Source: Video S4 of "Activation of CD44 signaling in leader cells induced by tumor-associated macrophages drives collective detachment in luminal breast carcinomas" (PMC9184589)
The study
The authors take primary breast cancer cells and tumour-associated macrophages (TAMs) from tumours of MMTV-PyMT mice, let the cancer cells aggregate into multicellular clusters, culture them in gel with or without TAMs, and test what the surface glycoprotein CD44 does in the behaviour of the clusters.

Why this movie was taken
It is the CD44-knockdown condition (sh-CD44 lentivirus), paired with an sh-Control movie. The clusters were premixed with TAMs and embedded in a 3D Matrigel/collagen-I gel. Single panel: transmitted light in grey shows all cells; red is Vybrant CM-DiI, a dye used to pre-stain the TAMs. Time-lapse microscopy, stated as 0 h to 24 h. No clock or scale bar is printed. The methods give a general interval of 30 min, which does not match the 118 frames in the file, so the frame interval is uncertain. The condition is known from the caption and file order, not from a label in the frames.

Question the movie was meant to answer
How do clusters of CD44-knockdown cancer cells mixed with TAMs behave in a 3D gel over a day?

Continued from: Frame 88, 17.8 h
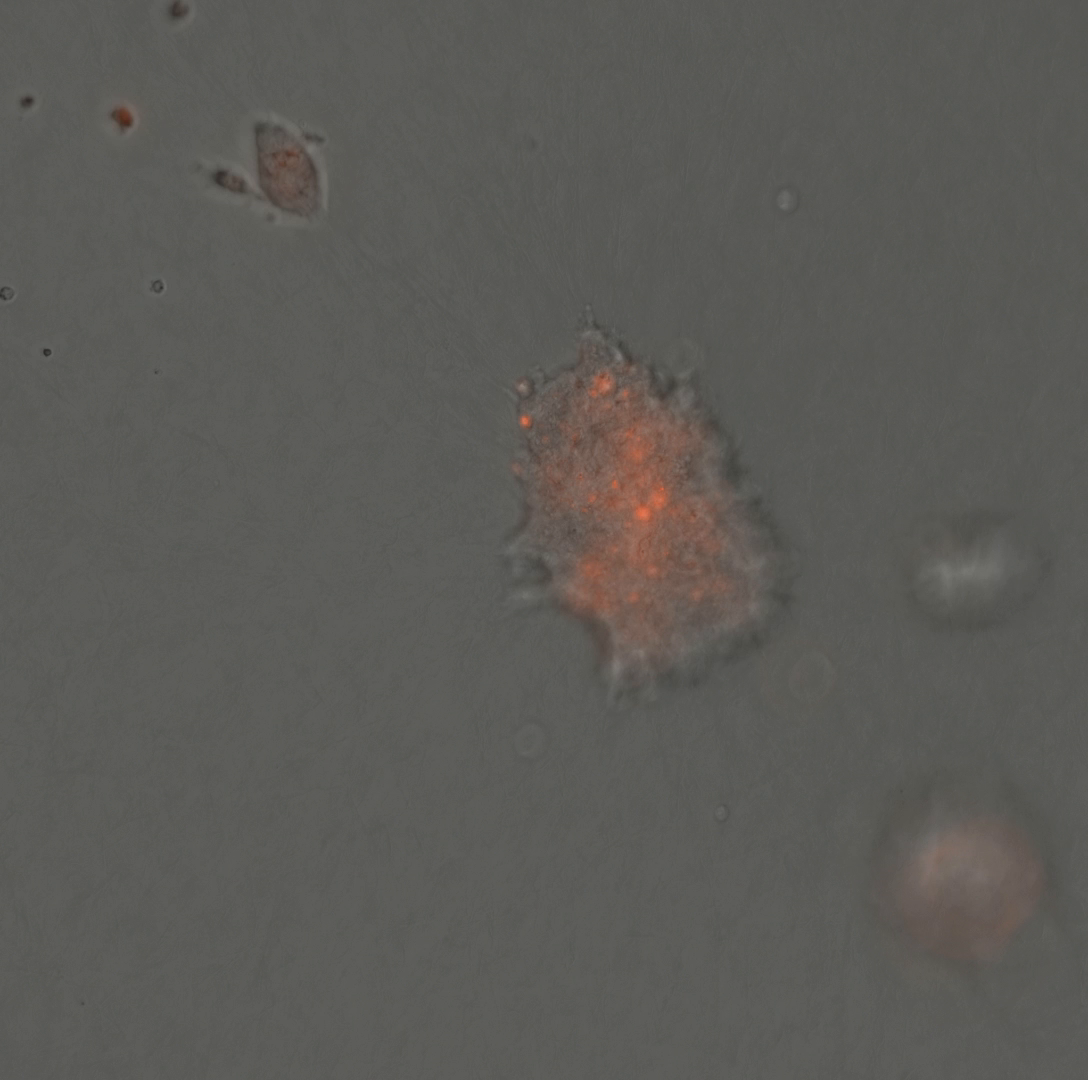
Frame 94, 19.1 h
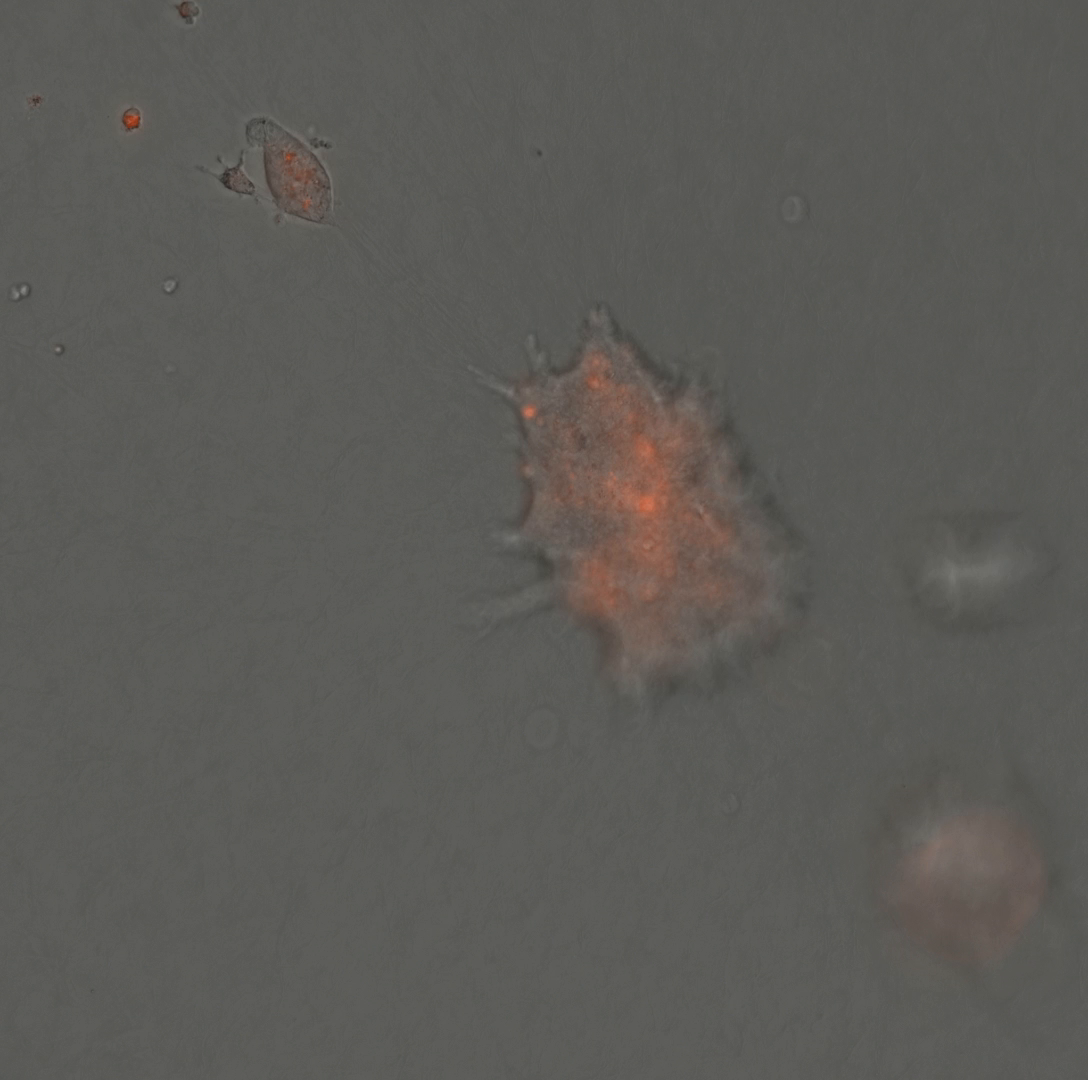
The cluster is shifting its outgrowth from the upper end to the flank facing the distant aggregate. The upper bulge gains no clear length, while the adjacent corner replaces a small rounded body with spikes by 18.5 h, and by 19.1 h bears two distinct processes. One points along the faint gel lines toward the aggregate, as expected if marginal cells extend actin-rich protrusions along tension-aligned collagen. Lower on that flank, a process lengthens and splits at its tip, so these contacts are more persistent than the earlier probe.

Objects above and below keep moving inward, so contraction along the long axis continues. A bright CM-DiI spot stays at the base of the corner processes, which look unlabelled themselves; a macrophage could be influencing neighbouring cancer cells there, but nothing shows it leading them.

The aggregate's satellite now shows branched protrusions, and the aggregate itself a rounded lobe. Both sharpen with a focus step after 18.9 h, so their timing is uncertain. No multicellular strand has formed.

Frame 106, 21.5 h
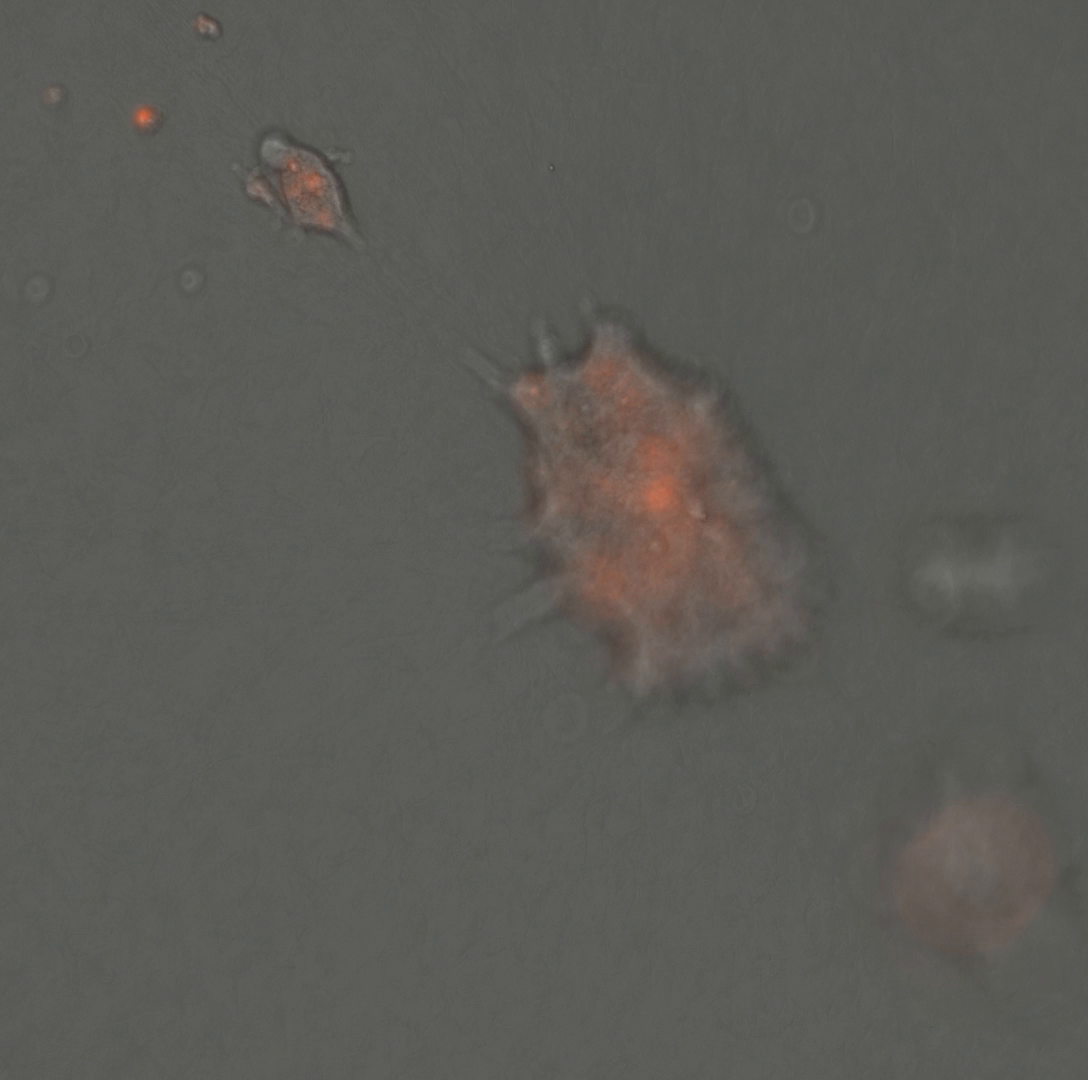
The cluster and the distant aggregate are extending toward each other along the same tensed gel lines. The cluster's corner sharpens outward and keeps both processes, while from about 20.3 h the aggregate draws out a pointed tip facing it. The gap narrows partly because the aggregate is carried inward with neighbouring objects, and partly because the tip advances beyond that drift. Tension-aligned collagen probably guides both, as leader cells of other breast tumour organoids protrude along aligned fibres [PMC10760762], though a chemical cue is possible. Objects above and below still converge, and those on the aggregate's side continue to move in.

The CM-DiI spot moves from the flank into the base of the corner processes, strengthening the case for a macrophage, or its dye-laden vesicles, near this front; the processes still look unlabelled. From about 20.3 h the spot blurs into a widening disc as it leaves focus, so its apparent size no longer reports a cell outline.

Elsewhere, the upper end swells to a blunt knob at 19.7 h, then becomes a wedge with a fine spike, remodelling without net advance. The satellite exchanges its branched arms for a single tail at 20.3 h, then forks again as it settles close to the aggregate. No multicellular strand forms.

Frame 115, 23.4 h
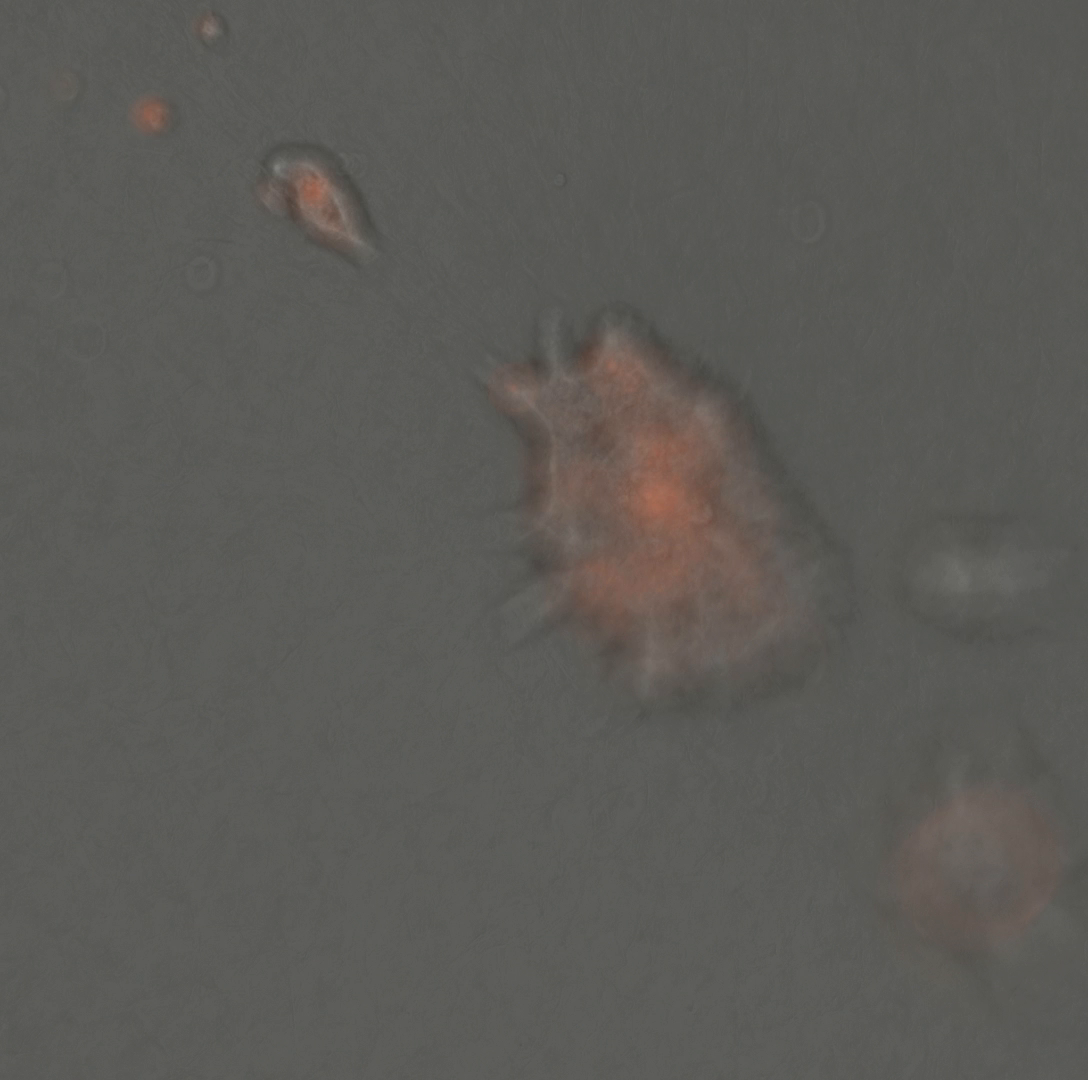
The cluster moves a labelled spot farther into the corner facing the distant aggregate. Its centre advances about one cell diameter outward between 21.5 and 23.4 h, although the gel there drifts the other way, and the leading process ahead of it shortens and fades. A macrophage, or a cancer cell that has taken up its dye, has therefore probably crept into the base of this process. The broad nose that CM-DiI seems to fill is mainly this one spot spreading into a larger, dimmer disc as focus is lost, so it does not show a wide cell front. Cell-body advance behind an anchored protrusion, driven by actomyosin traction, would fit the spot's path.

The aggregate's tip lengthens beyond shared drift, mostly by 22.8 h. Its satellite loses its separate outline by 23.4 h, perhaps by merging or slipping behind it, though blur could hide the boundary. The gap between the cell bodies narrows, without contact, and gel on the aggregate's side still moves toward the cluster, suggesting continued tension.

Other processes persist; the upper end's fine spike is lost from view, though softening focus could hide it. The knockdown cluster stays cohesive and grips the gel without forming a multicellular strand; alone it cannot assign anything to CD44.

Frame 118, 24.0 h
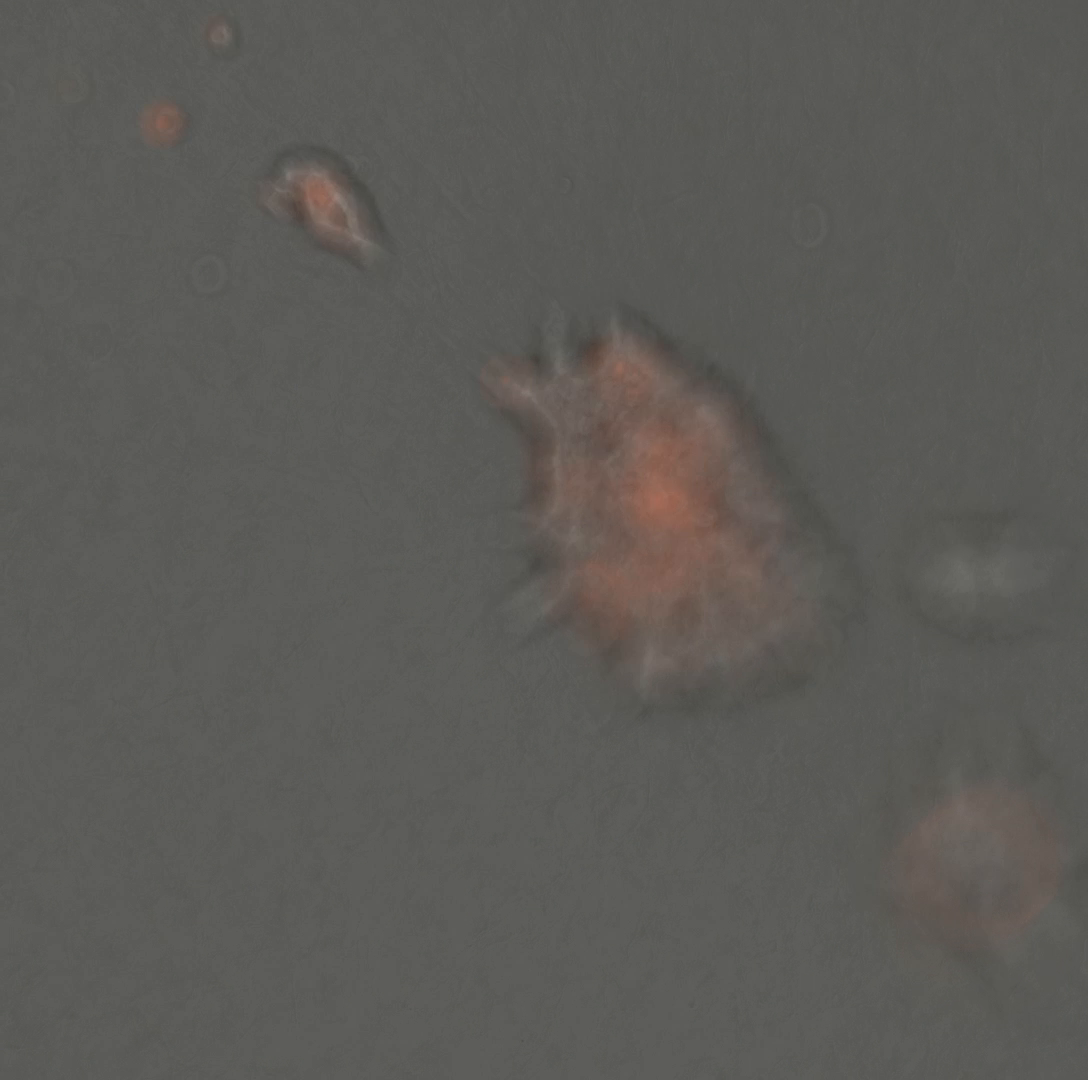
The labelled spot at the corner facing the distant aggregate shifts a little farther outward, by less than one cell diameter, against the inward drift of the gel. This still fits a macrophage or dye-bearing cancer cell working into the base of the leading process. The corner's rounded look comes largely from defocus of that spot, and traces of the fine process remain ahead of it, so no broad cell front has clearly replaced it. The aggregate's tip now moves no faster than neighbouring gel, so contraction probably carries it, and the gap narrows without contact. A blurred lobe at the aggregate's rear may be the satellite lying against it.

A fine spike is visible at the upper end again, so its loss at 23.4 h was probably a focus effect or brief remodelling.

By 24 h this CD44-knockdown cluster remains cohesive, tensions its gel and pushes out spikes and short processes, but forms no multicellular strand and shows no clear macrophage exit. One cluster cannot show whether CD44 loss limits invasion.

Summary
Tumour cells and CM-DiI-labelled macrophages form a cohesive mass in which cell-cell adhesion and cortical tension compete with traction on the gel. Until about 5.5 h the cluster rounds off: the attached lobe draws in and the margin smooths, without loss of projected area. The gel already moves inward from several sides, and this contraction continues at a roughly steady pace to 24 h, so traction precedes lasting protrusions by many hours. By 8.6 h the cluster lengthens slightly. From about 10 h marginal cells project into the gel, at first briefly, and by 14.8 h processes grip it at several points. Faint lines, probably tension-aligned collagen, run toward a distant labelled aggregate. By 17.8 h cell material follows a leading process at the upper end, and the cluster covers about 1.6 times its starting area. From 19 h outgrowth favours the corner facing the aggregate, which extends a tip in return around 20.3 h. A labelled spot moves into that corner's base and outward until 24 h, without contact. Late defocus turns this spot into a broad disc and blurs the outline, exaggerating any front. Protrusion and actomyosin traction probably drive this phase.

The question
The movie answers partly. This CD44-knockdown cluster with macrophages stays in one piece, rounds up (0–5.5 h) and pulls on its gel throughout. It then spreads and extends spikes and short processes (from about 10 h), but no multicellular strand, and no labelled cell clearly leaves. CD44 knockdown therefore does not abolish cohesion or matrix engagement here, although residual CD44 is possible. The sh-Control cluster in Video S3 also rounds, then spreads to a similar relative extent by 17.8 h (about 1.7 times its starting area). From about 12 h, however, it builds a broad multicellular wedge behind forked leading processes, with labelled spots inside, and keeps spreading to 24 h. Here only short, shifting processes appear. The contrast fits a role for CD44 in sustaining collective advance, but one cluster per condition, different starting shapes and neighbours, and late defocus here cannot establish it; nor is there a measure of knockdown or a macrophage-free culture. The file holds 40 distinct images, each shown about three times: the interval is about 37 min if the span is 24 h, or the span is 19.5 h if the interval is 30 min. Times are no finer than one image.

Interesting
1. The cluster and distant aggregate polarise toward each other along shared gel lines (14.8–24.0 h). They may communicate mechanically through aligned collagen; other breast tumour organoids protrude along aligned fibres [PMC10760762]. I am moderately confident of the alignment, less so of the cause, since a chemical cue also fits. Collagen reflection imaging, laser cutting of the lines and myosin inhibition would test this.

2. CM-DiI spots enter local outgrowths: the lower process (10.5–11.1 and 12.9 h), then the base of the corner process (19.1–24.0 h). A macrophage may lead or assist local outgrowth. Confidence is low to moderate because DiI can pass to unlabelled cells [PMC10353338] and focus drifts. Genetically labelled macrophages and cancer cells, confocal imaging and macrophage depletion would tell.

3. The gel contracts steadily from the first hours, while sustained protrusion starts only after 10 h. The cluster may need to build matrix tension or adhesions before processes can hold. I am fairly sure of the sequence in this cluster, but not of its generality or cause. Varying gel stiffness, blocking integrins and measuring traction across many clusters would test it.

